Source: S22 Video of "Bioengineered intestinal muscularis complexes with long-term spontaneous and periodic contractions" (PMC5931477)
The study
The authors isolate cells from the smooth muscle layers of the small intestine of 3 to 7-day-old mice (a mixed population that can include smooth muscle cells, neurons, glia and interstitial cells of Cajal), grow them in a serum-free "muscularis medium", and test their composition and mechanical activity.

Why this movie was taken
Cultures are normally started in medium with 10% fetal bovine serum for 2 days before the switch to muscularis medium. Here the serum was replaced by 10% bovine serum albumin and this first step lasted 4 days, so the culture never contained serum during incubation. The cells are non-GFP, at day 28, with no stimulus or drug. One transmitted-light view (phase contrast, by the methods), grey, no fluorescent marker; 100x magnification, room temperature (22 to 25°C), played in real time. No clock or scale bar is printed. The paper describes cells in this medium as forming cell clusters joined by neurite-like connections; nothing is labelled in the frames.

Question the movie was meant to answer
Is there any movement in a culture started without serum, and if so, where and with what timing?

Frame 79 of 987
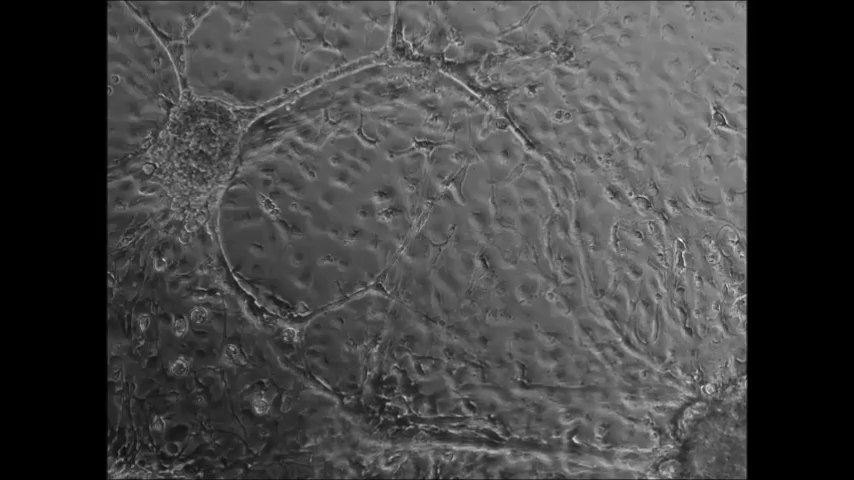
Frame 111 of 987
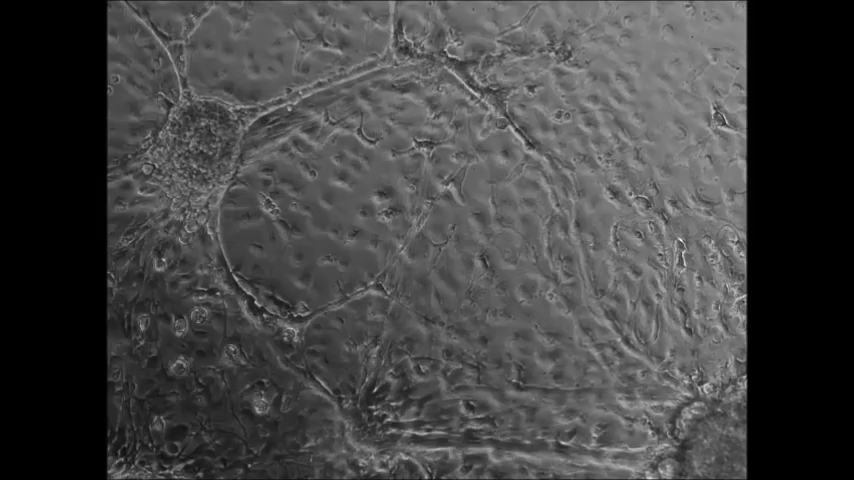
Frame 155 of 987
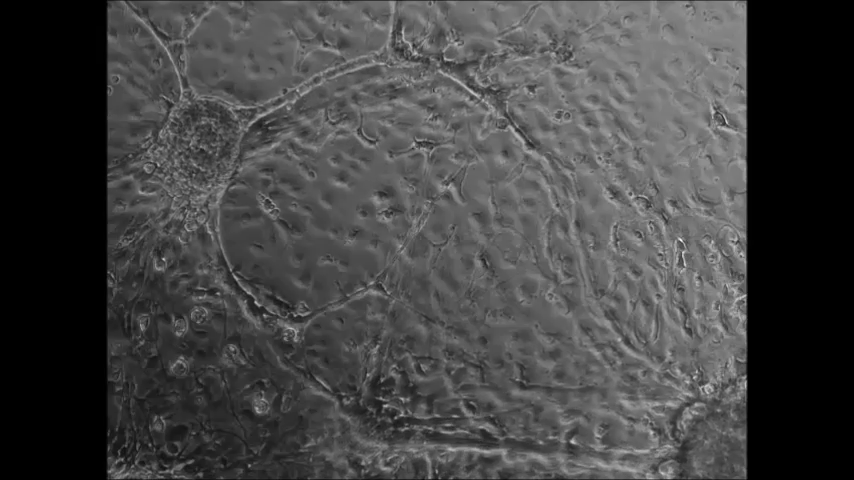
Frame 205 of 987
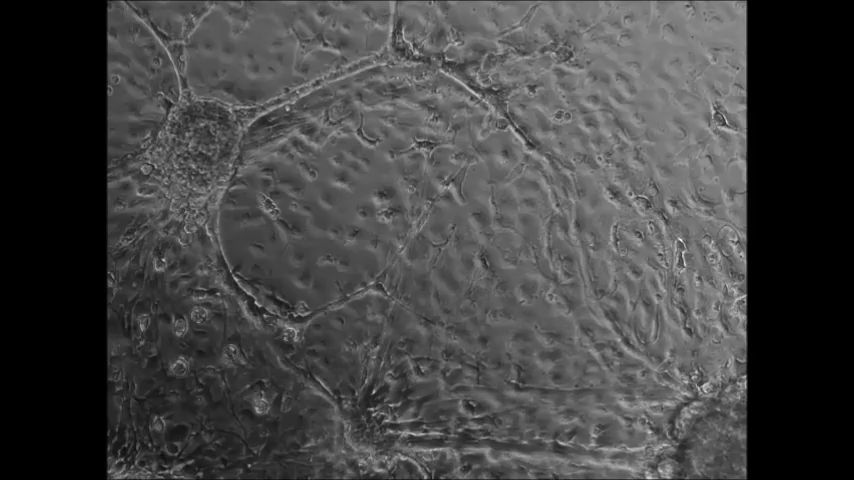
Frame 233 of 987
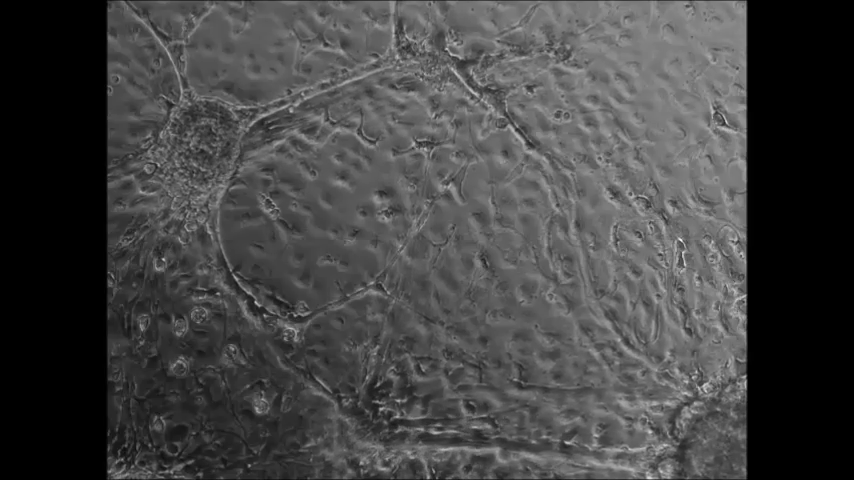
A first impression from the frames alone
The second aggregate repeatedly pulls just as the fan lets go, so the two ends of one bundle may alternate. The notes record the second aggregate drawing inward while the fan slackens in the first six fan beats (around frames 70-79, 145-155, 233-249, close to 475, the middle of 649-775, and the middle of 839-883). The strands often pass their resting place, so recoil alone does not explain it. An aggregate beating independently about every 78 frames should start at scattered times in the fan cycle. Repeated onset during fan release would qualify the summary's claim that phases are scattered. Stretch by the fan might reset or trigger the aggregate, since stretch-evoked contraction is well known in smooth muscle. The order is seen; the mechanism is inference. Onsets are coarse, and six events with overlapping recoil could mislead.

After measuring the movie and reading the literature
Two ends of one bundle seem to alternate
In a cultured sheet of mouse gut muscle cells, a clump at one end of a bundle pulled while the other end relaxed in five of six cases, but it kept a steady beat of about 2.6 seconds whether or not the other end had moved, so this recording does not show that one end triggers the other.

What cannot be settled here comes first: nobody cut, stretched or electrically recorded the bundle, so cause is untested, and six fan beats are few.

The movie shows two contracting centres joined by parallel strands: a fan-shaped web, and a rounded aggregate cut off by the frame edge. The first reader saw the aggregate draw inward as the fan slackened and proposed that fan stretch triggers or resets it.

The sight itself holds. In five of six fan beats the aggregate starts during the fan's release, and in the sixth just before it. The aggregate is contracting rather than merely recoiling: its rim approaches its interior in 12 of 12 beats, although a noisier, purely interior pair recovers only six. Strands clearly pass rest in four of six.

The omitted beats change the meaning. The aggregate makes twelve beats, about 79 frames apart (SD 6), and six of them do not follow a fan beat. They continue through the long fan pauses. The fan is irregular, 88-238 frames between beats. Because one fan beat lasts about one aggregate period, it will nearly always contain an aggregate onset; shuffled trains reach five or more of six in release with p 0.135. Aggregate intervals with a fan onset average 77.6 frames and those without 80.0 (p 0.65), so no reset is measurable, though shifts of about 8 frames or less would be missed.

Several measurements lean against full independence. Lag scatter gives p 0.11, fan phase p 0.08-0.09, and fan beats follow aggregate beats sooner than expected, p 0.08. That last lean points to the opposite direction of influence, or to a shared signal.

Other movies do not decide it. In S2 the chosen nodes move rigidly together. In S9, before drug, a centre cluster compacts at about 0.37 of its neighbour's cycle in 17 beats (R 0.79). These lie in three runs with nearly equal periods, so the nominal p overstates the case, but it shows that a fixed lag can occur, and it lowered my confidence.

The passages I read describe interconnected clusters and calcium spread, and the figures plot single-cluster periods; S2 Note has only text on S22. The nearest known work shows gut organoids becoming synchronous when bridged by smooth muscle.

Commitment, for this one pair: the aggregate's beat is its own and the alternation mostly coincidence, about 70%. Weak coupling remains open; several minutes of recording would test it.

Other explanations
1. Fan stretch triggers or resets the aggregate: ~10%. For: 5 of 6 lags are 50-62 frames; S9 shows a fixed lag elsewhere. Against: 6 of 12 aggregate beats occur unprompted, at the same period; no interval change; stretch starts 30-62 frames before the onset.
2. The reverse, aggregate pull helps start the fan, or a shared signal reaches both: ~15%. For: 3 of 6 fan beats follow within 14 frames (null p 0.095), mean lag p 0.08. Against: 6 of 12 aggregate beats are followed by no fan beat before the next.
3. Elastic recoil only: <3%. Against: beats without fan release and compaction. Recoil does add to rim motion.
4. Drift or repeated frames: <2%.

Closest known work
Nearest: PMC12373395 (passages opened), chicken gut contractile organoids: independent rhythms become synchronous on fusion or when bridged by smooth muscle, with possible mechanical feedback. Same: joined gut-muscle oscillators. Differs: synchrony there; in S22 two different rhythms persist across a bundle. Left as new: only a description of this pair's timing in one mouse culture, and a possible fixed lag in S9.
PMC5931477 (passages opened): same cultures, periodic connected clusters, calcium passing along correlated spots.
PMC6131399 (passages opened): rhythmic gut muscle and ICC cultures; frequencies, no pairwise phase in the passages.
PMC8313529 (abstract only): mechanical communication between beating heart cell aggregates.

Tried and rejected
Dense optical flow stopped part-way, unused. Arch patch lost tracking (median correlation 0.42). S2 pair: rigid tug-of-war. First S9 attempt used a badly tracked link patch (correlation 0.59; R 0.32, p 0.12) and was replaced by well tracked centre patches (R 0.77-0.80) and then by compaction. Other S9 patches: left node lost (0.24); lower cluster weak (R 0.41, p 0.02). The S9 tile map suggested 2.5-2.9 and 5.8 s, but 2.54 and 2.65 are adjacent bins; it is not used as evidence of independence. About ten literature searches limit the novelty statement.

